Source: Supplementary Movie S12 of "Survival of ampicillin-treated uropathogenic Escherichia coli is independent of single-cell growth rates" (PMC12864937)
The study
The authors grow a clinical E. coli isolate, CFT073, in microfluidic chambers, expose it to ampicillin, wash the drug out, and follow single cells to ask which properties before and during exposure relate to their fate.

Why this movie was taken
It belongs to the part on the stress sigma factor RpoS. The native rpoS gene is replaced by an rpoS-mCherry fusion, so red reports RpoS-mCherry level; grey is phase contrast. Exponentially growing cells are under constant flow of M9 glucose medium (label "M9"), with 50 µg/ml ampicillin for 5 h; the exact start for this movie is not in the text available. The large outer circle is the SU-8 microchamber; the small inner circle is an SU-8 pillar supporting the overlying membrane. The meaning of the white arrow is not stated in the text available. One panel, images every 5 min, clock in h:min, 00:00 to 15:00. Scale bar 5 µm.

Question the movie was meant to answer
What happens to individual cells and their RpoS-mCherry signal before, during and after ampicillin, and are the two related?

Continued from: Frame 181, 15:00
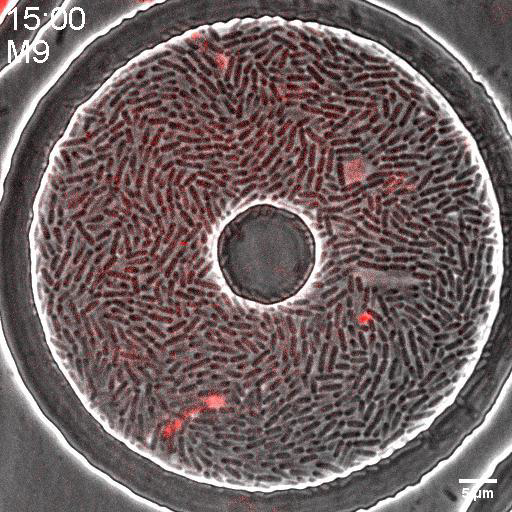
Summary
Growing *E. coli* must cross-link new wall against turgor, a step ampicillin blocks. In drug-free M9, two founder rods and their descendants doubled about every 35 to 40 min, with RpoS-mCherry low after the first frames. Ampicillin arrived at about 03:05. Rods first lengthened without dividing (03:15 to 03:50), probably through PBP3 inhibition. From about 04:00 most lysed, while others lost their wall and became spheroplasts that swelled, became lobed or burst. RpoS-mCherry diverged from about 04:15: a curved filament and several spheroplasts became very bright, while others stayed dim.

Washout came between 08:05 and 08:10, but wall-deficient cells kept failing for hours, and the bright filament collapsed between 10:40 and 10:45. The survivor was a dim wall-deficient cell: it budded beside a dim rod at about 05:40, became lobed from 07:15, and its second lobe broke into small dense bodies by 08:25. Its main part burst by 09:00, but the clump from the lobe put out a rod from about 09:15, reached 80 to 100 cells by 12:00 at about the pre-drug pace, and almost filled the chamber by 14:10 to 15:00. The growing colony crushed or displaced most remaining wall-deficient cells. RpoS-mCherry rose broadly in its crowded rods after 14:20.

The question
Largely answered for this chamber. Cells grew before the drug (00:00 to 03:00), so the chamber population was not dormant, and its RpoS-mCherry was low and uniform once the early signal faded. Under ampicillin most cells died, while the remaining cells varied widely in signal (07:10). The cell that founded the regrowing lineage can be followed back to its bud at 05:40. Its signal was about twice the pre-drug level under ampicillin, near the median of the cells still dense and far below the brightest, and fell to about the pre-drug level around washout. No RpoS-high cell was seen to regrow, and the filament died after washout. High RpoS was therefore neither needed nor sufficient for recovery here. The founder's ancestry among the pre-drug rods was not resolved, but those rods did not differ clearly. The arrow at 00:00 probably marks the ancestor of the survivor, as arrows do in the paper's YFP movies. One lineage in one chamber cannot give a correlation.

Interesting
1. The survivor passed through a wall-deficient, lobed state and recovered from a fragment, and branched Y-shaped cells persisted in its colony beyond 13:25. Wall-deficient *E. coli* made with penicillin G can return to rods after drug removal (PMC7991099). Quite sure of the sequence, unsure whether the fragment lost all its wall. Test: fluorescent D-amino acids marking wall synthesis, with shorter intervals.

2. Large, round spheroplasts, both RpoS-high and RpoS-low, swelled for hours and burst, whereas a small piece of a squeezed, lobed cell recovered. In the penicillin G work, cells deformed under a low ceiling reverted and large spheres did not (PMC7991099). Size or deformation may decide which wall-deficient cells can rebuild. Fairly sure of the contrast, unsure of the cause. Test: vary chamber height, and add osmoprotection after washout.

3. RpoS-mCherry rose unevenly from about an hour into ampicillin, including in the filament, which kept its shape, so rounding cannot explain that case. Bright cells may be reporting damage or failed proteolysis, as a consequence of injury, not protection. Quite sure of the rise, unsure of its cause. Test: an RpoS-dependent promoter reporter, an mCherry-only control, and survival in *rpoS* and *rssB* mutants.

